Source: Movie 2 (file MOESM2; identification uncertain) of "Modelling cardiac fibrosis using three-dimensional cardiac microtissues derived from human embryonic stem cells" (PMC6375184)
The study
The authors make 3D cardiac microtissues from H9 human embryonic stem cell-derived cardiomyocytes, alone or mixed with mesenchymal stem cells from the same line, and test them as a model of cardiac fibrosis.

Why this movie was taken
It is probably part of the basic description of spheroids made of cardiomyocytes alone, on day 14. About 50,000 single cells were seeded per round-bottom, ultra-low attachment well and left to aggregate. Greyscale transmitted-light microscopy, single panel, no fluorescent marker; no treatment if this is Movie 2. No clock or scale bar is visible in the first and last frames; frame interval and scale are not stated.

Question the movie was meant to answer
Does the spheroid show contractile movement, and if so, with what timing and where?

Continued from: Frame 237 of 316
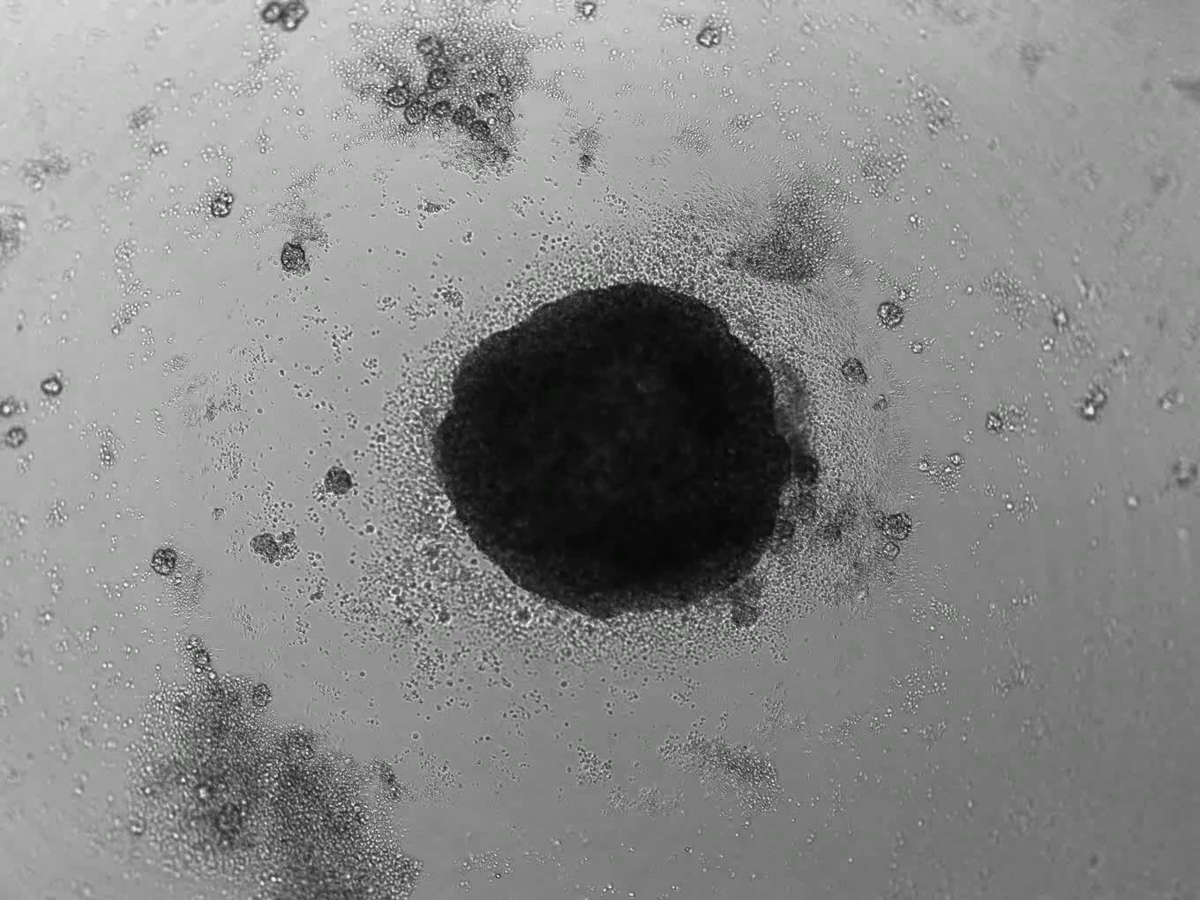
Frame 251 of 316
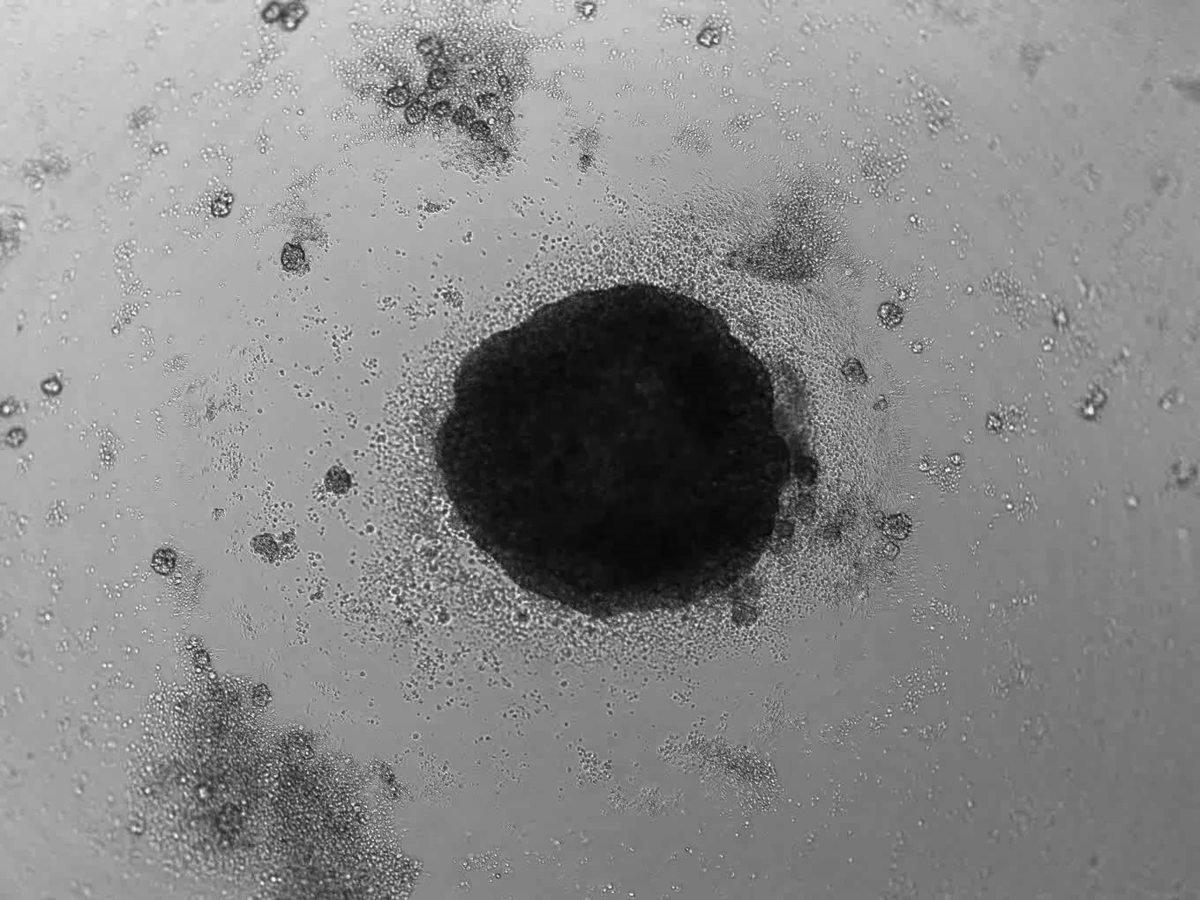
The microtissue has peaked, held and largely relaxed its fifth contraction. The rim spreads a little more after frame 237, reaching its peak by about frame 241, and the cardiomyocytes keep it near there until about frame 246. By frame 249 nearly half of the widening has gone and by frame 251 about four-fifths. The loose cells beside the halo-side flank are still about half displaced as they begin to slide back out.

Release follows the fourth by about 52 frames, the same as the onset spacing. Beat duration therefore stays locked to the rhythm.

No second twitch interrupts the hold. In cardiomyocytes generally, the plateau keeps sodium channels inactivated, so cells cannot be re-excited until they repolarise. That refractoriness probably helps keep these beats separate, letting calcium fall and force decay before the next trigger, although the movie records neither voltage nor calcium.

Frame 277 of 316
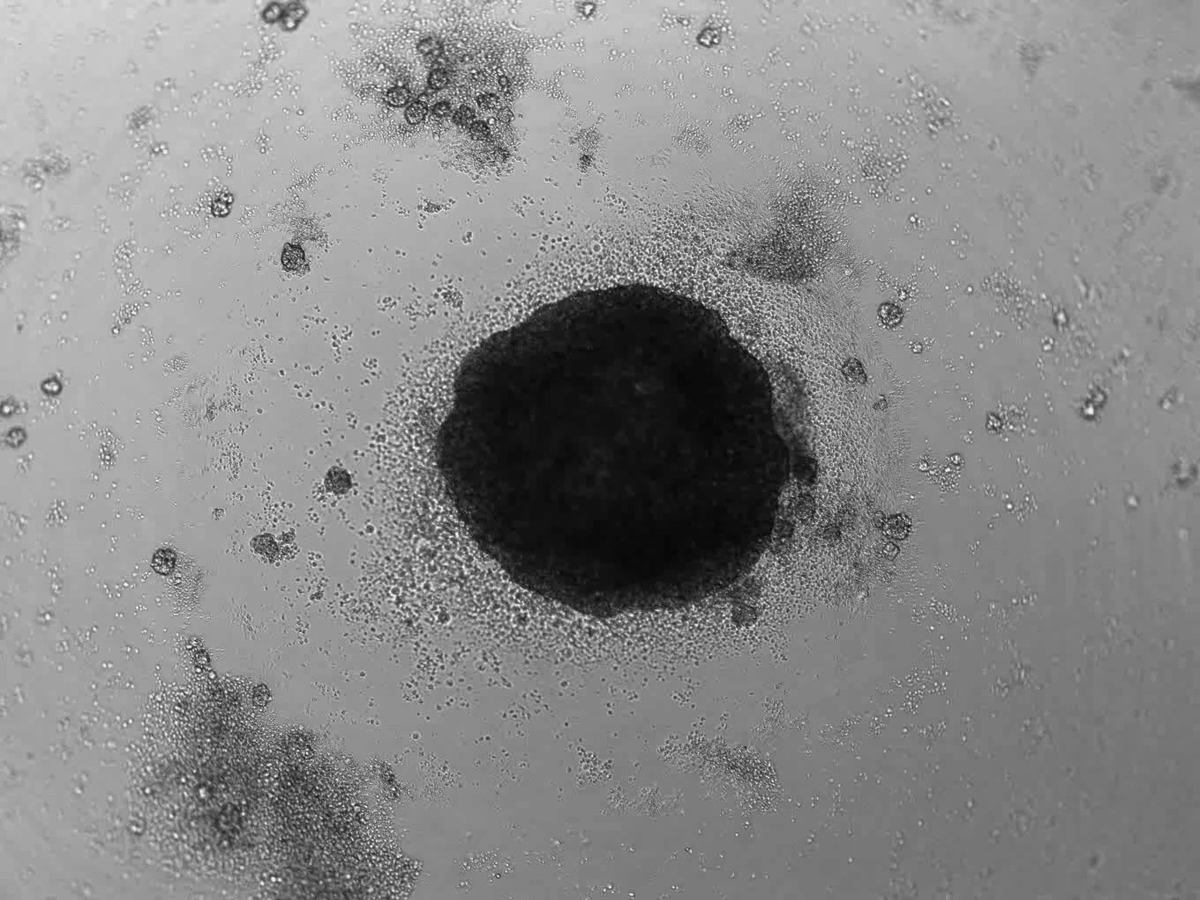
The microtissue has completed its fifth relaxation and is now resting in diastole, so its cardiomyocytes have again let go of their tension. The rim is back within about a tenth of its resting outline by frame 255, with little further settling by frame 260. The loose cells beside the halo-side flank have refilled the clear patch over the same period. From then to frame 277 the rim stays essentially unchanged, at least 17 frames of quiet.

Relaxation is itself energy-dependent: ATP frees myosin from actin and powers the SERCA pumps that return calcium to the stores. The repeated full recoil suggests that the cells still meet this cost. No aftercontraction follows the beat, which argues against a large, synchronised spontaneous calcium release from overloaded stores, although small or deep events would be hidden.

Pacemaker-like cells are probably drifting back toward threshold. At the average cycle of 52 frames, the sixth contraction should begin near frame 287, so stillness at frame 277 fits the rhythm rather than a missed beat.

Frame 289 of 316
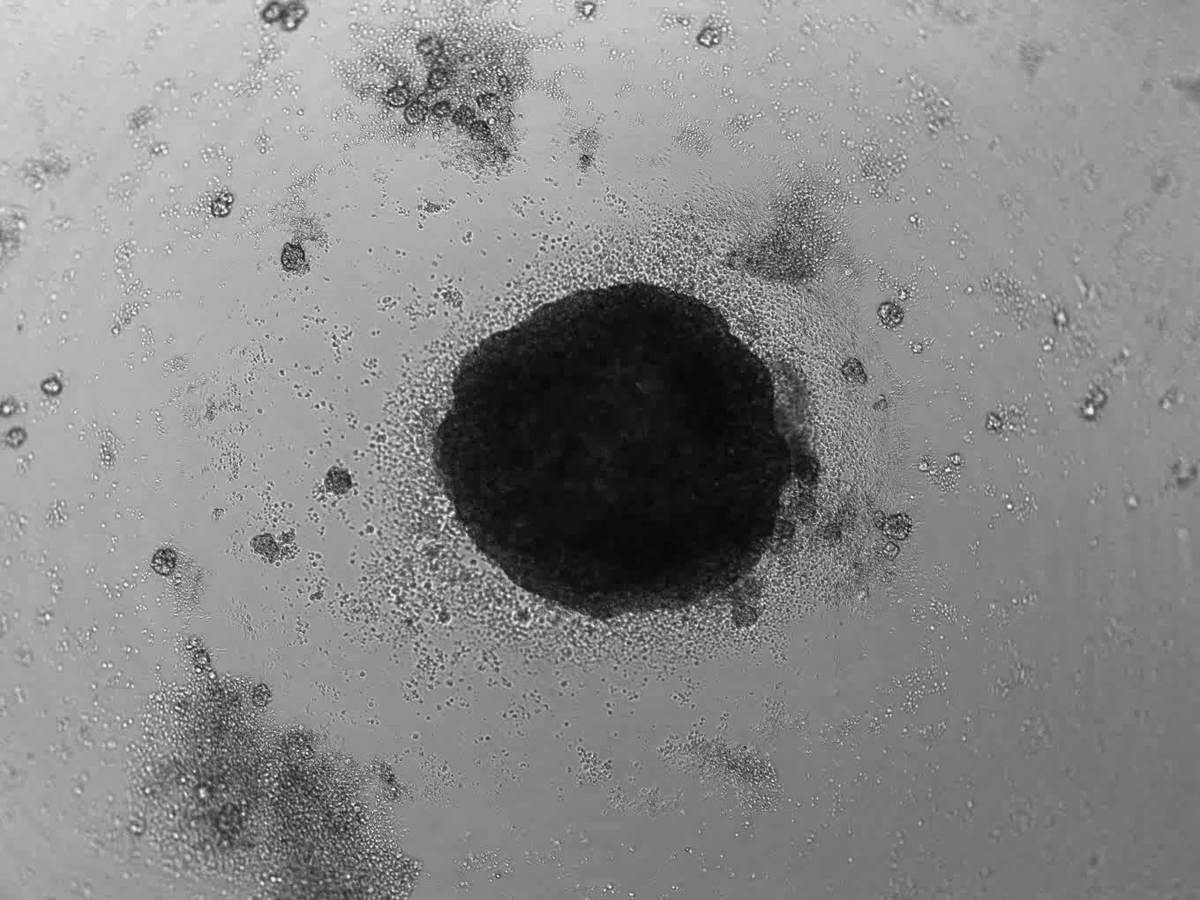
The microtissue has begun its sixth contraction at the time predicted from earlier beats, so its cardiomyocytes keep their rhythm. The rim is still almost at rest at frame 287; by frame 289 it has spread outward to about three-quarters of its usual excursion, and the loose cells beside the halo-side flank have been drawn in, opening the clear patch. The five intervals are each 51 to 52 frames, with no visible dropped or extra beat.

Most of the shape change appears within two frames, whereas most of each recoil took about six to eight. Contraction therefore starts more abruptly than it ends. That would fit a regenerative action potential triggering calcium release in many coupled cells almost together, followed by slower calcium removal and cross-bridge detachment. Different parts of the rim reach half their movement within about one frame of each other, too close to reveal where the beat begins. Whether tension has peaked is not yet clear.

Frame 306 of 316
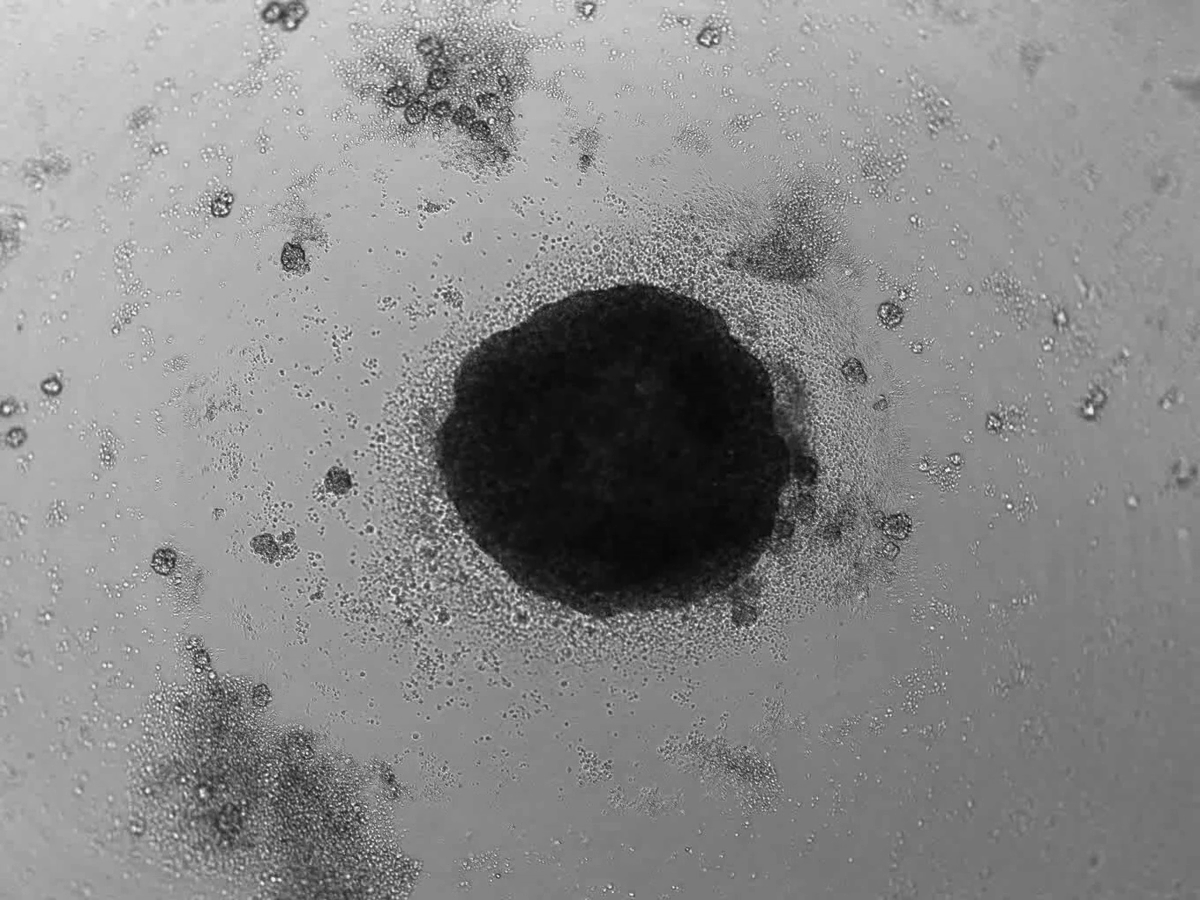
The microtissue has completed its sixth contraction and has largely relaxed, so its cardiomyocytes repeat the same cycle of shortening, hold and release. The rim reaches nearly full widening by about frame 291 and keeps it to about frame 299. By frame 303 about three-quarters of the widening has gone, and by frame 306 nearly nine-tenths. The loose cells beside the halo-side flank lag again, with about a quarter of their displacement left. The upstroke takes about four frames, so it is faster than the recoil but not by a large factor.

Release follows the fifth by about 52 frames. In all six beats the tissue's outline widens by 1.5 to 1.6% in area. Stable beat length and amplitude suggest that calcium removed between beats matches calcium entering and released, with no visible fatigue. Stiff fibrotic matrix would be expected to restrain shortening, but this movie alone cannot show how much restraint is present. The next beat should fall after the recording ends.

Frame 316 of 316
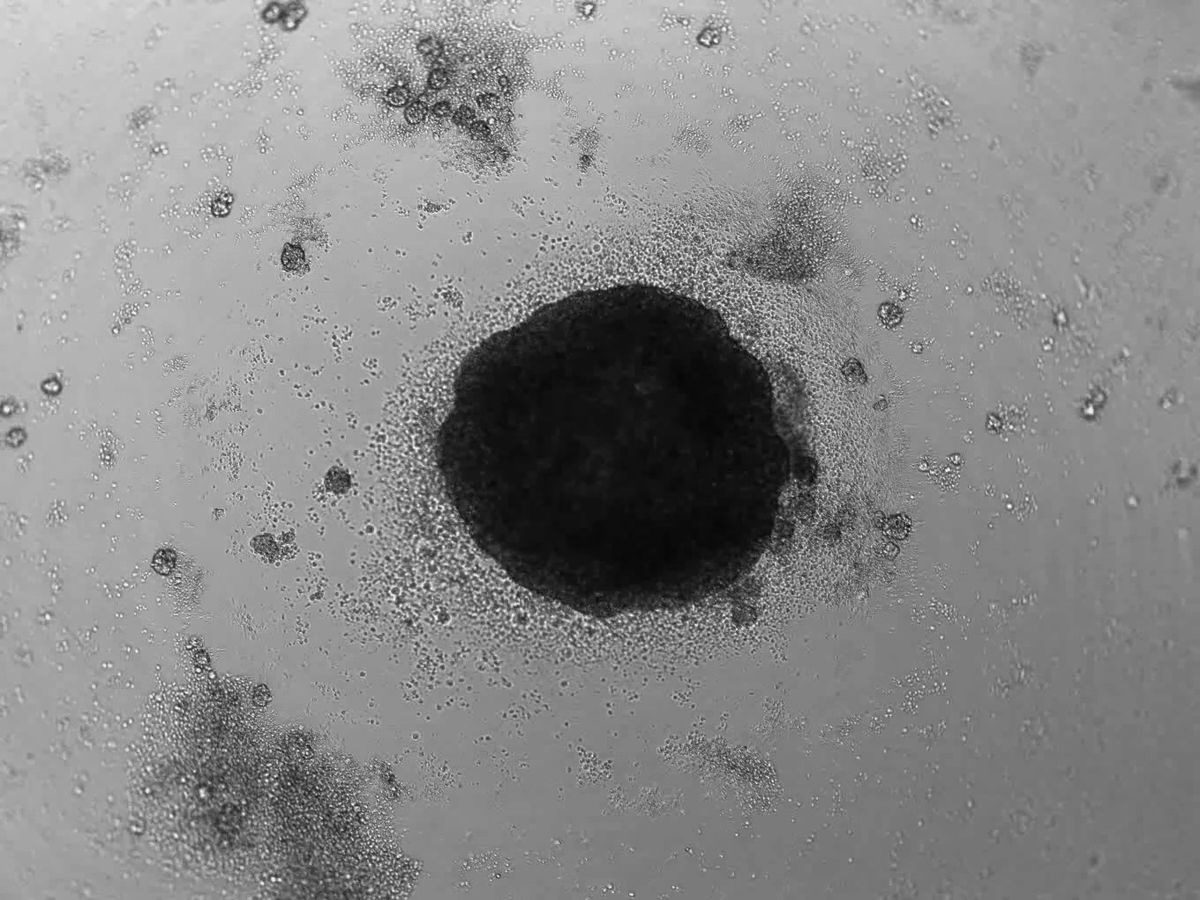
The microtissue has come to rest after its sixth beat, and its cardiomyocytes end the recording in diastole. Little rim recoil remains after about frame 309, while the loose cells beside the halo-side flank creep the last part of the way back. No aftercontraction follows. Calcium is probably low enough for troponin to block most cross-bridges while pacemaker-like cells drift toward threshold; a seventh beat would be due near frame 339.

For the movie's question, the spheroid contracts rhythmically, every 52 frames, and is occupied by shortening, hold and recoil for roughly a third of each cycle. The rim spreads outward most at the lobe beside the halo and at the edge opposite it, moderately on the flank with clusters, and least at the shoulder beside the lobe; the loose cells next to the tissue are drawn inward at each beat. The return to the same resting shape shows no visible lasting deformation. This fits one dominant pacemaker and good coupling, but without voltage, calcium or a time scale the movie cannot show where beats start, how fast they spread or the rate per minute.

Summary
The opaque microtissue behaves as a spontaneously beating cardiac muscle. It contracts six times, beginning at about frames 28, 80, 132, 184, 235 and 287, a cycle of 52 frames. In each beat the rim spreads outward around most of its circumference, widening the outline by 1.5 to 1.6% in area, while loose cells beside the tissue are drawn inward and partly under it. The tissue nears full deformation within about four frames and holds it for roughly six to nine. Relaxation is half complete near frames 41, 93, 145, 197, 249 and 301; the rim settles within about another ten frames, the loose cells more slowly, and the tissue rests until the next beat.

Probably pacemaker-like cells depolarise spontaneously and recruit neighbours through gap junctions. Calcium entry and store release would then drive sarcomere shortening, and calcium removal with elastic recoil would restore the shape. The movie records only the mechanics, not voltage, calcium or junctions. At frame 316 the outline closely matches frame 1, so the beats leave no obvious lasting deformation.

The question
Yes, the spheroid contracts, and the movie answers this clearly: compare rest at frames 1, 79 and 277 with contraction at frames 85 and 241; frame 95 catches relaxation. Timing is clear in frames, with six regular beats, no visible skipped or extra beat, and roughly a third of each cycle spent shortening, holding or recoiling. The slowly changing surroundings argue against a looped clip. It is only partly answered in real terms, because no frame interval is given. Location is also partly answered: the rim moves most at the lobe beside the loose-cell halo and at the edge opposite the halo, less on the flank with attached clusters, and least at the shoulder beside the lobe. Rim regions start within about a frame of each other, and the opaque interior hides where beats start and how they spread. Another file is listed as the cardiomyocyte-only spheroid and shows a different one, so whether mesenchymal cells are present here stays open.

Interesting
First, the outline widens when the muscle contracts. A nearly incompressible tissue has probably shortened along the line of sight and bulged sideways, though tilting could contribute. The widening is secure, the cause is not. Side-view or multi-depth imaging of the same beats would test it.

Second, the loose cells are pulled toward the tissue at both the halo side and the opposite edge, some slip beneath it, and they return after the rim has recovered. The underside may drag cells stuck to it, or medium may be drawn in beneath. The inward movement is secure, its driver unknown. Tracer beads in the medium, or gently washing the loose cells away, would separate these.

Third, the hold differs between regions: the top edge starts easing about four frames before the rim near the clusters. This could reflect longer calcium transients, local stiffness or passive stretch by neighbours. The difference recurs in every beat but is small. Fast timed voltage and calcium imaging, with troponin T and collagen staining, would help distinguish them.

